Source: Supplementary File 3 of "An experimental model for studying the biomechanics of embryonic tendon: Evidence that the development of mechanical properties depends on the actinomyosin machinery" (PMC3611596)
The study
The authors seed tendon cells from the metatarsal tendons of day-13 chick embryos in fibrin gels held between two fixed pins. Over about 7 days in culture these become linear, tendon-like constructs. They test what the actin and non-muscle myosin II machinery does in this process.

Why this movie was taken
It is one of a set of live phase-contrast movies of the edge of a gel at T6, treated with 0.1% DMSO (control), 25 µM blebbistatin (non-muscle myosin II inhibitor) or 10 µM cytochalasin (disassembles the actin cytoskeleton). The caption does not name the treatment in this file; it is probably one of the two inhibitors, but which one is unsure. Single panel, 20x objective, no fluorescence. The coloured dots (cyan, blue, green, red) are manual tracking marks on individual cells, not stains. Images were collected every 5 min for 12 h; the file has 69 frames, so the interval between its frames is uncertain. No clock or scale bar is visible in the supplied frames.

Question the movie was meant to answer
Under this treatment, how do the edge of the gel and the individual cells behave over time, and do the cells change position relative to one another?

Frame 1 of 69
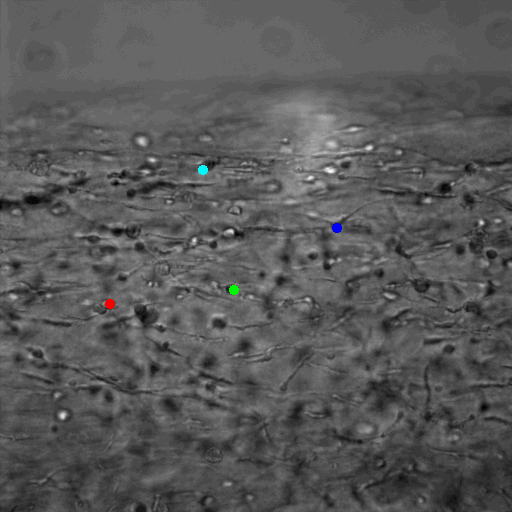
Embryonic chick tendon fibroblasts are embedded in a fibrin gel anchored at two pins, and the filmed region is its free edge, with cell-free medium beyond. Cells of this type normally grip the matrix through integrin adhesions and pull on it with actin filaments driven by non-muscle myosin II. Because the pins resist shortening along their axis, this pull draws the free sides inward and builds tension between the pins, which tends to align cells and matrix. The experiment removes part of that machinery: blebbistatin would block the motor but leave actin filaments, whereas cytochalasin would dismantle the filaments themselves. This file's drug is not named, and one frame cannot identify it.

The gel already carries the imprint of tension: near the edge, many cells are long, thin and parallel to it, as expected where the matrix has been pulled taut. Deeper in, the cells are more mixed, with oblique and branching processes among rounded bodies, some probably just out of focus. Extended processes show that cell shape has not wholly collapsed, but they do not prove that the cells are still pulling. The four tracked cells lie at different depths from the edge, so later frames can separate gel carrying its cells along together from cells migrating past one another.

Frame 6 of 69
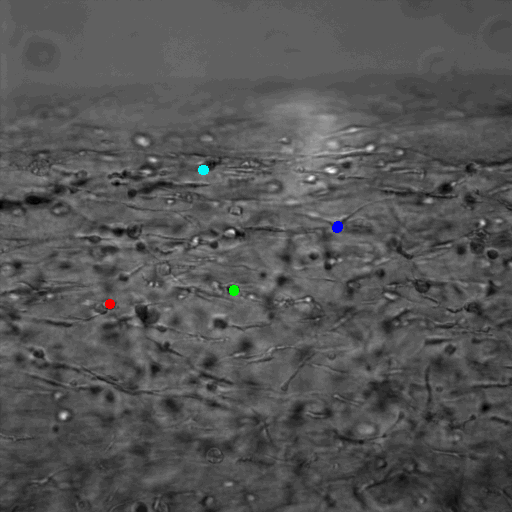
The construct is mechanically quiet over this interval, probably about 25 to 50 minutes: its free edge neither draws inward nor springs outward, and the four tracked cells keep essentially the same spacing. Some deeper cells shift very slightly along the pin axis, but this is too small to separate from stage drift or to call migration.

The lack of recoil means that no sudden release of tension is visible here. Any fast elastic relaxation may have finished before filming, or the remodelled matrix may be holding the shape without much active pulling; a balance between cell pull and gel stiffness would look equally still. The cells also keep their long processes, with no obvious wave of retraction or rounding. Disassembling actin often makes fibroblasts retract, but cells confined in matrix can keep their processes, supported by microtubules, so this brief stability does not identify the drug.

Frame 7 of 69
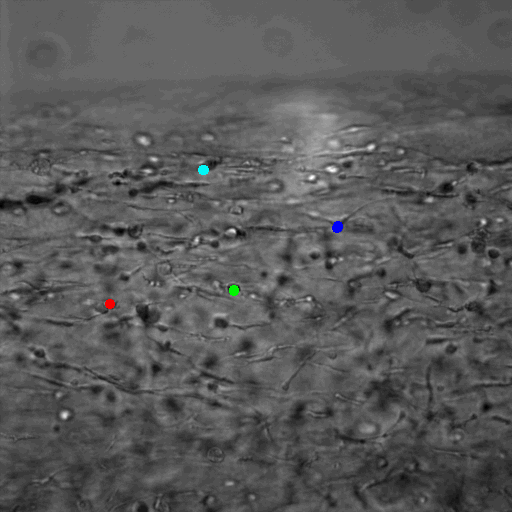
The construct barely changes over this single interval, probably 5 to 10 minutes. Cells near the edge and deeper ones shift together by a very small amount along the pin axis and keep their spacing, which fits slight stage drift or the gel carrying its cells as one body, and not cells crawling past one another. The free edge neither advances nor retreats.

The branched cell bearing one of the tracking marks, a little below the aligned edge layer, keeps both its oblique processes at the same length and curvature, and its neighbours hold their shapes too. These processes are therefore neither retracting nor extending measurably on this timescale. Fibroblasts in 3D matrix often remodel protrusions within tens of minutes, so an interval this short cannot tell drug-suppressed activity from an ordinary pause, nor one inhibitor from the other.

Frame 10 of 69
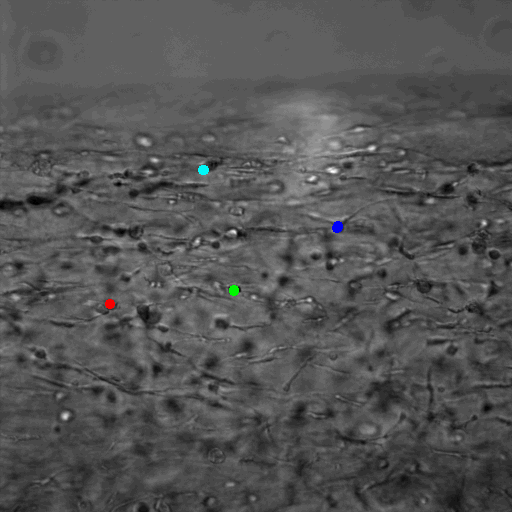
Most of the construct stays mechanically quiet over these three intervals, probably 15 to 30 minutes, with no resolvable inward pull or recoil of its free edge. Cells at all depths make small shared steps back and forth along the pin axis, keeping their spacing, as stage jitter would. The rounded cell with a single long process and the oblique rod-like process below it neither extend nor retract measurably.

With the shared step set aside, a few fibroblasts begin to shift on their own. In the outermost gel, a small rounded cell moves along the pin axis by about half its own width and changes outline, while the round body nearby stays put. A slender dark cell on the deep side of the deepest tracked cell draws in its trailing end by a fifth or so of its length. These shifts are small and could still be pauses between protrusions, not yet migration. Drawing in a rear end usually takes some actomyosin tension or a weakened adhesion, so neither inhibitor is excluded.

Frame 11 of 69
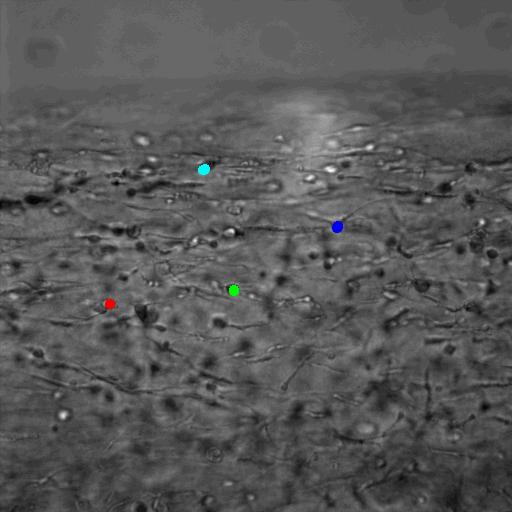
The construct shows no measurable biological change over this single interval, probably 5 to 10 minutes. Cells in the aligned edge layer and those deeper in the gel move together by the same tiny amount along the pin axis, with no stretching or shear between depths. This fits the stage jitter already suspected; a contracting or relaxing gel anchored at its pins would be expected to deform unevenly, most visibly toward its free edge, which holds its position.

The rounded cell with a single long process keeps its length and bend, and the branched and oblique cells also hold their shapes, so protrusion and retraction remain below what this interval can resolve. The tracking marks stay almost still while the cells beneath them shift slightly, so at this scale the cells themselves are the better measure of spacing. The treatment remains unidentified.

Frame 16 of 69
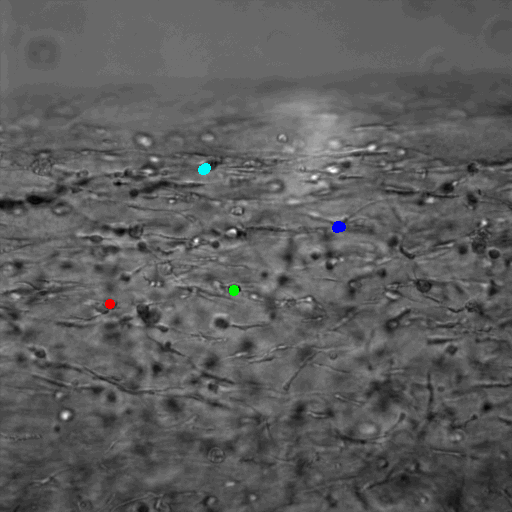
Individual fibroblasts are now moving through a construct that otherwise holds still over these five intervals, probably 25 to 50 minutes. Deep in the gel, the slender dark cell beside the deepest tracked cell advances along the pin axis by about a third of its length: its rear end draws in while a thin leading process reaches forward. A front that extends as the rear follows fits active crawling; tilting or passive drift would not be expected to leave its neighbours unmoved.

In the outermost gel, a bright, compact cell stretches into a long sliver along the pin axis, sending its leading end well ahead of its starting place. The small rounded cell some distance along the same layer stops and rounds up instead. Crawling fibroblasts often alternate elongation, translocation and rounding, so the two may be at different phases of the same cycle.

Most deeper cells, including the rounded cell with one process and its large dark neighbour, only share the stage jitter, which also explains the lengthening of two tracking marks. The gel edge holds its place. Crawling normally needs actin assembly, so in these cells actin is probably not wholly disabled.

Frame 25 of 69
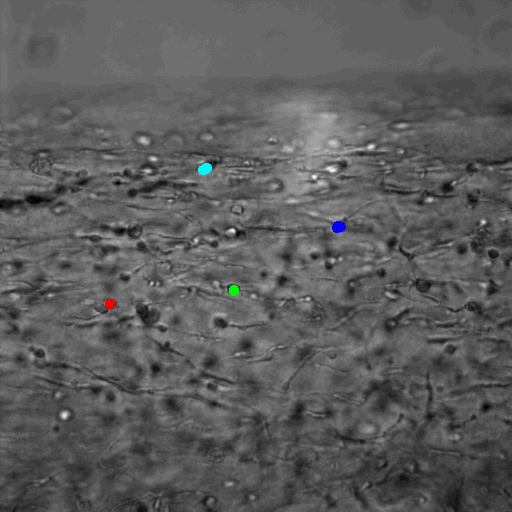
At least three fibroblasts migrate along the pin axis over these nine intervals, probably 45 to 90 minutes, while the gel around them barely deforms. The slender deep cell moves on by most of its length, its rear catching up with the leading process, and passes beneath the process of the deepest tracked cell. In the outermost gel, the cell that had stretched into a sliver gathers its body at the leading end and shortens again. The small rounded cell beyond it resumes its movement the opposite way, by a little more than its own width, while round bodies beside it stay put. Opposite directions, with fixed neighbours between, rule out stage movement and make passive flow unlikely.

Near the branched tracked cell, an elongated cell of the aligned layer raises a short process from one end toward the gel edge, across the pin axis. Neighbouring cells also sharpen, so focus may exaggerate this.

The rounded cell with one process and most deeper cells keep their places, and the edge shows no inward pull. Some cells can therefore crawl, as fibroblasts may by actin-driven protrusion, without visibly contracting the construct.

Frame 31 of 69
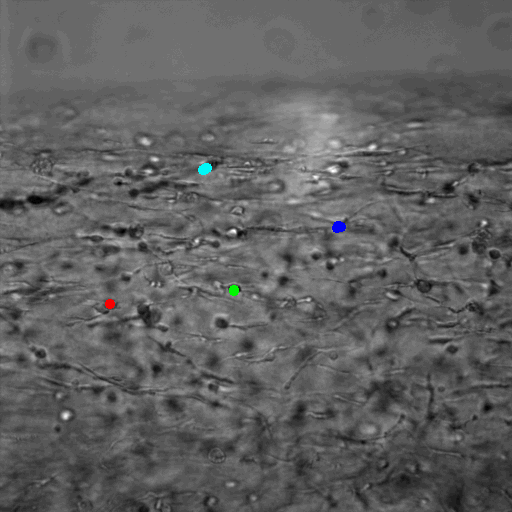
Migration continues along the pin axis over these six intervals, probably 30 to 60 minutes, within a construct whose edge is not pulled inward. The small outer cell flattens from a compact body into a thin sliver parallel to the edge, sending a long process ahead of it; this is the same cell polarising in its direction of travel. The other outer cell moves the opposite way by about most of a body length. Deeper, the slender cell keeps advancing toward the large dark cell, now beyond the deepest tracked cell's branching process.

Most fibroblasts stay put. The large dark cell, the rounded cell with one process and the oblique rod-like process share only the usual jitter, probably held by adhesion or by entrapment in matrix. The process raised across the pin axis by the elongated cell near the branched tracked cell persists, and a small body below the aligned layer looks flatter and more arched.

Migratory cells thus pass between stationary ones, so cells do change position relative to one another. After roughly 2.5 to 5 hours of filming, crawling and lasting processes argue against a general collapse of the actin cytoskeleton, without naming the drug.

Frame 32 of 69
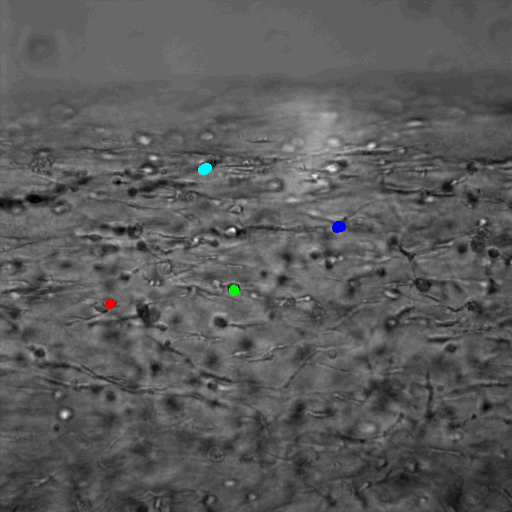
The migrating fibroblasts make only a small advance over this single interval, probably 5 to 10 minutes. The thin outer cell's bright body shifts forward within its sliver, toward the end already extended along the pin axis, as expected if the body is following its leading process. The other outer cell and the slender deep cell shift too little to separate from measurement error.

The rounded cell with one process, its large dark neighbour and the cells nearer the edge all step together, mainly along the pin axis, keeping their spacing while the tracking marks stay still. The dark rim beside the mid-depth mark is this shared jitter and not crawling. The free edge shows no change of tension over so short a time.

The small arched body below the aligned layer has a slightly more angular outline but stays beside the same neighbours, which could be minor remodelling or focus. The long processes persist, and the drug remains unidentified.

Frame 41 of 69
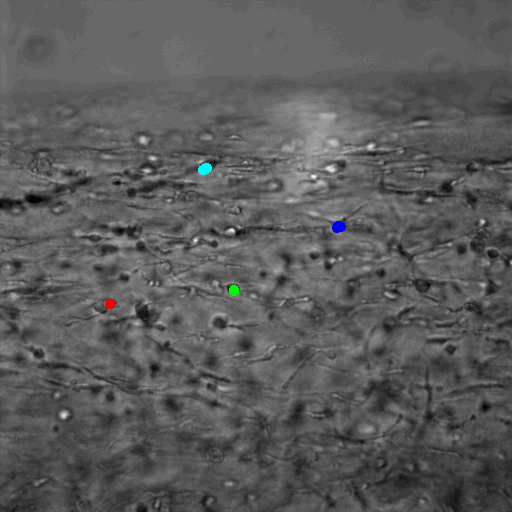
The small outer fibroblast makes its longest run over these nine intervals, probably 45 to 95 minutes: it travels along the pin axis by more than its own drawn-out length and approaches a round neighbour that has stayed put. Its continuous path shows that the sliver has moved, not that another body came into focus. The other outer cell goes on the opposite way. The slender deep cell reaches the large dark cell and merges in view with the processes beside it, having covered about two of its own body lengths since filming began. These are crawling cells passing through a nearly stationary population.

Processes also change. The tracked cell in the aligned layer now has an oblique dark strand reaching toward its deeper neighbour, which builds up gradually and probably is a new process. The rounded deep cell's single process begins to fade and shorten at its far end, perhaps retracting or leaving focus.

The edge is not pulled inward. The outer gel has instead shifted outward relative to deeper gel by about a tenth of a small cell's width, most in the outermost layer, which suggests very slight relaxation, though focus drift could contribute. Cells can therefore crawl while the construct develops no visible contraction.

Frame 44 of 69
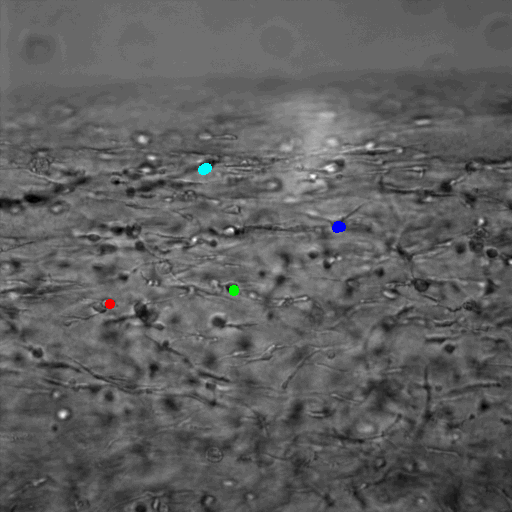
The small outer fibroblast arrives at its stationary round neighbour over these three intervals, probably 15 to 30 minutes. It stretches along the pin axis, and its thin leading process bridges the gap, so the two look joined by a strand. They are probably two cells making contact, or overlapping at different depths, because one travelled here while the other never moved. The other outer cell makes only a slight further advance.

The oblique strand between the tracked cell of the aligned layer and its deeper neighbour now spans the gap. The elongated cell near the branched tracked cell keeps its sharp bend, with one end still raised across the pin axis, so no attachment appears to have let go there.

The large dark cell and the rounded cell step together with the stage, though the rounded cell's process continues to shorten or fade at its tip. The gel does not contract. Local protrusion and crawling without contraction of the whole construct fit a system in which actin assembly persists but collective pull is weak; this does not identify the drug.

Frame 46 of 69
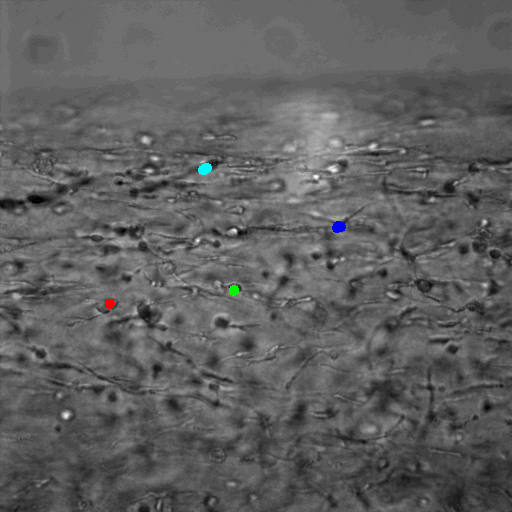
The small outer fibroblast creeps a little farther toward its stationary round neighbour over these two intervals, probably 10 to 20 minutes, with its thin process still spanning the gap. The gap shortens as the body follows, which fits a cell crawling along its own leading process more than one stable cell with two swellings. The advance is slower than on its approach, perhaps because of contact, or an ordinary pause.

The large dark cell, the rounded cell with one process and the oblique rod-like process, together with the cells near the edge, all step along the pin axis by the same small amount. Blurred features in the cell-free medium make a similar step, so this is the stage. Among these cells there is no resolvable crawling, contraction or recoil.

The free edge keeps its place over so short a time. The contrast between one moving cell and many still ones suggests that motility differs between cells, perhaps because those in the loose outermost gel are less confined.

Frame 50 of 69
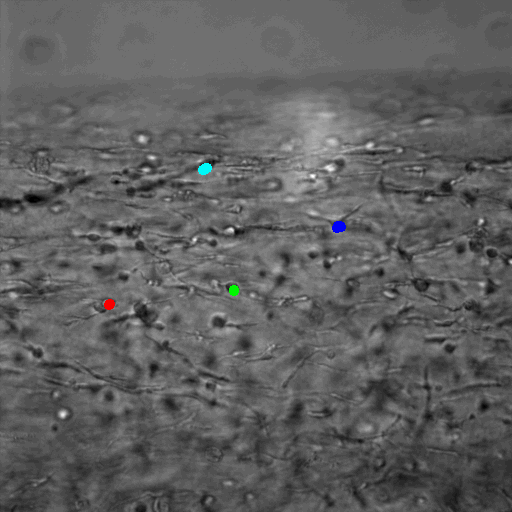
The small outer fibroblast draws level with its round neighbour over these four intervals, probably 20 to 40 minutes. Its body moves on by about a body width and begins to overlap the stationary cell, so the two bodies and strand now look like one shorter, tapered sliver. The shortening is therefore the closing of a gap between a moving cell and a still one, not a process being withdrawn. The other outer cell advances slightly the opposite way.

The large dark cell, the rounded cell and the long oblique processes below them step together along the pin axis with blurred features in the medium, which is stage movement. The rounded cell's process stays at its new, shorter length, about a third less than early in filming.

The outermost gel has crept very slightly farther outward relative to the deeper gel, the opposite of what contraction would produce. Slow relaxation is possible, although the shift is small enough for a change of focus to matter. Crawling by single cells thus continues without inward movement of the gel, which requires only local, weak traction.

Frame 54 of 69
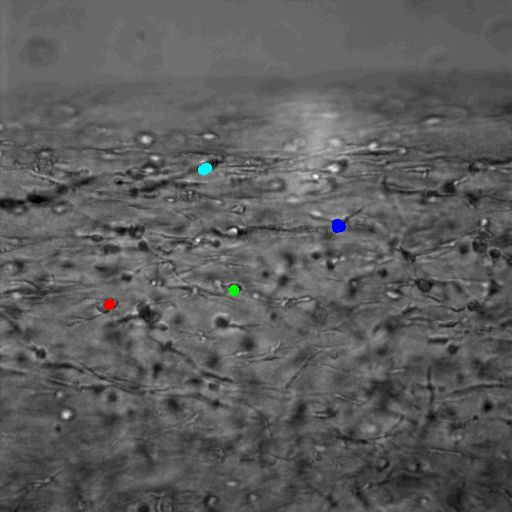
The small outer fibroblast crosses the position of its round neighbour over these four intervals, probably 20 to 40 minutes. The two now lie over one another and appear as a single compact, bright body, so the apparent rounding is an overlap of two cells and not a cell losing adhesion. The moving cell's thin process already points beyond the neighbour, and the round cell itself has not been pushed along. They may be sliding over one another, or simply lie at different depths.

The large dark cell, the rounded cell with one process and the oblique processes below them make one small shared step along the pin axis, matched by blurred features in the medium. The dark rim switching sides of the mid-depth mark is this stage movement again.

The gel edge is not drawn inward. A fibroblast that neither stops nor turns on meeting another suggests weak contact inhibition or separate planes. Its travel shows that this cell still generates enough local traction to move, whatever has happened to pull across the construct.

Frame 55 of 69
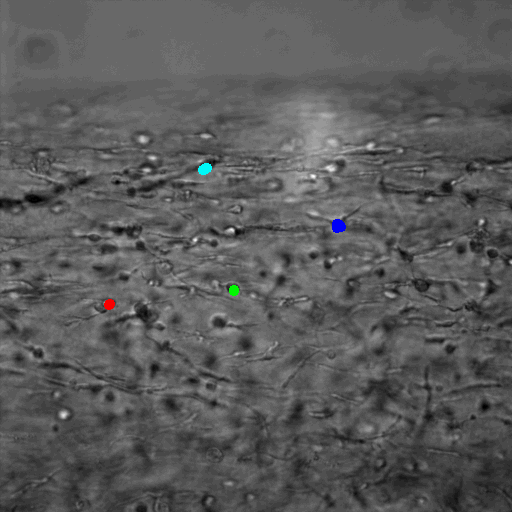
The construct shows little change over this single interval, probably 5 to 10 minutes. The small outer fibroblast remains over its round neighbour, still seen as one compact bright body, and its further advance is barely measurable. A thin process continues past the neighbour along the pin axis, so it probably has not stopped.

The large dark cell, the rounded cell with one process, the oblique processes below them and the cells of the aligned edge layer all step along the pin axis by nearly the same amount, without stretch or shear between depths. The tracking marks do not follow, so the dark rim on the other side of the mid-depth mark is stage movement. The deeper processes keep their lengths and bends.

The free edge holds its place. The interval is too short to say whether the outer cell has slowed on contact, and the drug remains unidentified.

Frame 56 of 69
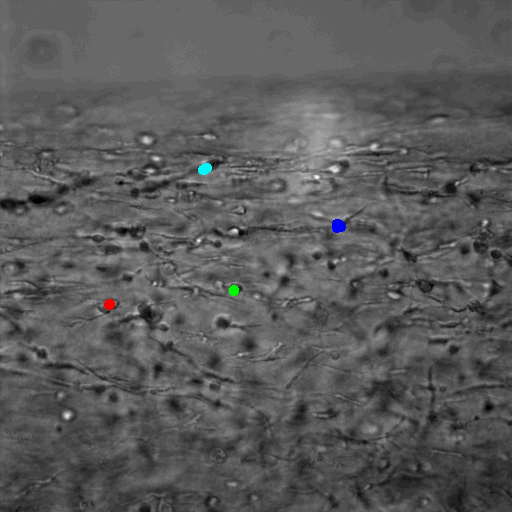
The small outer fibroblast begins to emerge on the far side of its round neighbour over this single interval, probably 5 to 10 minutes, advancing by a fraction of its width in the same direction as before. Its leading process now points past the neighbour, and the round cell stays where it was. A moving and a still cell in almost the same place again suggest that they occupy different depths or slide over one another.

The large dark cell, the rounded cell with one process, the oblique processes below them and the aligned cells near the edge all step back along the pin axis by the same amount. Blurred features in the cell-free medium step with them, so this is the stage reversing, not contraction; the dark rims beside the still tracking marks have the same cause.

With that step set aside, the deeper cells keep their neighbours and processes, and the edge is not drawn inward. Most cells therefore still appear held by adhesion or entrapment, and motility is confined to a few.

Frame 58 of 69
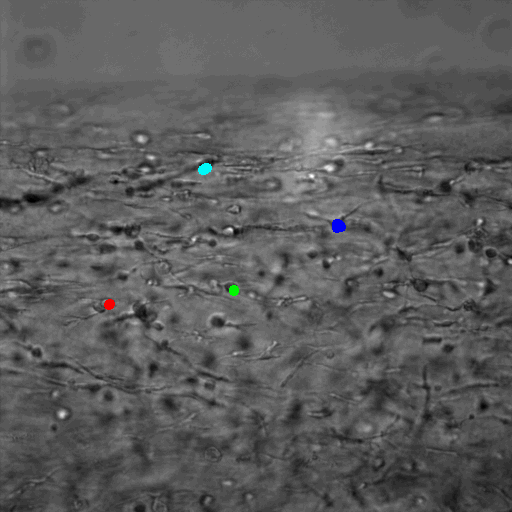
The small outer fibroblast is now passing its round neighbour, over these two intervals, probably 10 to 20 minutes. It draws out a thin bright process ahead of it along the pin axis, while its body trails over the neighbour's far side. This is protrusion before the body follows, the same sequence it showed on its approach. Its pace is lower than in mid-movie, perhaps because of contact with the neighbour or a natural pause.

The large dark cell, the rounded cell with one process, the oblique processes below them and the aligned cells near the edge all step along the pin axis by about the same amount, mostly in the second interval, and blurred features in the medium step the same way. That is stage movement, and it leaves the tracked cells' dark rims trailing on one side of their marks.

With it removed, the deeper cells keep their spacing. The uniform shift gives no sign of net traction across the gel, so local crawling continues without measurable contraction.

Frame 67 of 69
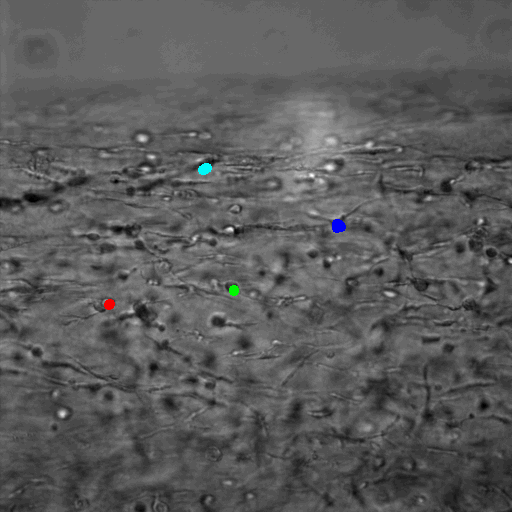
The small outer fibroblast completes its passage over these nine intervals, probably 45 to 95 minutes. Its bright body now lies beyond the stationary round neighbour, with a long thin process leading along the pin axis, so the two are again seen as separate bodies. It has exchanged places with a cell that never moved, although its pace has dropped well below that of its mid-movie run. The other outer cell continues the opposite way and then fades, probably by leaving the focal plane.

The branched tracked cell's oblique process can be followed farther toward the edge than just before, without its base moving. It reaches about as far as the longer, curved process seen at the start, so its far part may have re-extended or returned to focus.

Most deeper cells keep their neighbours. The outermost gel has shifted outward relative to deeper gel by about a fifth of a small cell's width since filming began, with less movement at each greater depth. Slight relaxation is a plausible reading and contraction is not. Crawling and persisting processes without contraction would suit blebbistatin, but do not exclude partial loss of actin.

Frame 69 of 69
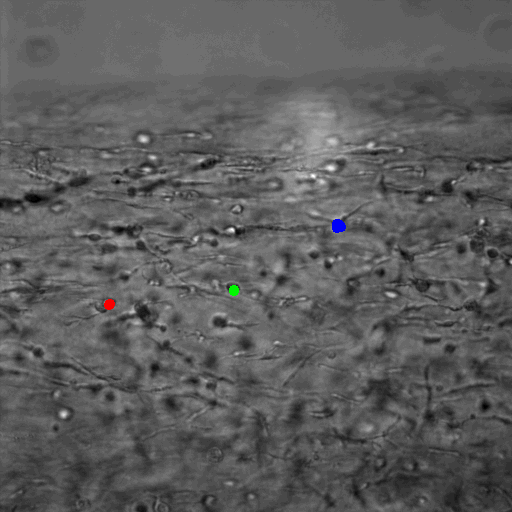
The small outer fibroblast is still moving away from the round neighbour it has passed, by a fraction of its width over these last two intervals, probably 10 to 20 minutes, with its process extended ahead. The rounded deep cell, the large dark cell and the cells near the edge keep their spacing as all share one small step along the pin axis, best explained by stage movement.

The tracking mark in the aligned edge layer is absent from the last frame, exposing a dark, elongated, oblique cell joined by a strand to its deeper neighbour; this is the end of the annotation, not detachment or death. The branched cell's process shows no clear further growth.

Across the movie, most cells kept their neighbours, but at least three crawled along the pin axis, in both directions, and one passed a stationary cell. The gel was not drawn inward, and its outer layer crept slightly outward. Motility by single cells therefore persisted while contraction of the construct was absent. Lost actomyosin pull probably contributes, but the drug cannot be named from these frames.

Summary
Embryonic tendon fibroblasts normally pull on fibrin through integrin adhesions and actin filaments driven by non-muscle myosin II. Because the pins resist shortening, that pull narrows the gel and aligns cells along the pin axis. This construct already carried that alignment at its edge when filming began.

Over the movie (about 6 to 12 hours, depending on the frame interval), the construct was not drawn inward. Once stage steps are removed, its outer gel crept outward relative to deeper gel by about a fifth of a small cell's width, with less movement at each greater depth. This suggests slight relaxation, though slow focus drift could contribute.

Most fibroblasts kept their neighbours, but at least three crawled along the pin axis. A slender deep cell covered about two body lengths by frame 41 and reached the large dark cell. Two cells in the outermost gel each travelled almost a fifth of the field width in opposite directions, alternately stretching and gathering up. One met a stationary round cell and passed it between frames 50 and 67. Several other cells changed their processes. Local protrusion and crawling therefore continued without contraction of the whole construct.

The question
The gel edge does not draw in, and the four tracked cells stay within about a mark's width of their starting spacing (three are still marked in frame 69). The marked cells are not representative of all cells: some unmarked cells clearly change position relative to their neighbours (slender deep cell, frames 7–41; outer cells, frames 10–69).

In Supplementary File 1, probably the control although its treatment is not named in the file, the edge draws inward by about 7% of the field width. Scale and frame count differ, but here the much smaller shift is outward. This supports loss of construct-wide pull under treatment. The movie does not name the drug. Crawling with leading processes argues that actin assembly is not wholly lost, at least in the moving cells.

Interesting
1. Single cells crawl while the gel does not contract. Low traction may be enough to move one cell but not to draw in the gel. In fibrin under a growth-factor gradient, blebbistatin slightly increased protrusion of human fibroblasts without increasing migration (PMC4623072), so crawling alone does not identify it. Confidence is high for the movement, low for the drug. Actin labelling in migrating and still cells would help.

2. The outer gel creeps outward, graded with depth. Loss of cell tension could allow this; cytochalasin D slightly relaxed anchored collagen gels (PMC6650198). Confidence is moderate for the shift, low for the cause. Matrix-embedded beads in z-stacks, with DMSO and drug washout, would separate relaxation from focus.

3. Processes reorganise near the edge: the tracked cell of the aligned layer gains an oblique strand to its deeper neighbour between about frames 28 and 44, and an elongated cell raises a process across the pin axis by frame 25. Deeper, the rounded cell's process loses about a third of its visible length between frames 33 and 45. The branched tracked cell's process reaches about as far late as it did early, so it shows no net growth. Confidence is moderate for the changes; membrane labelling with confocal imaging would separate growth and retraction from focus.

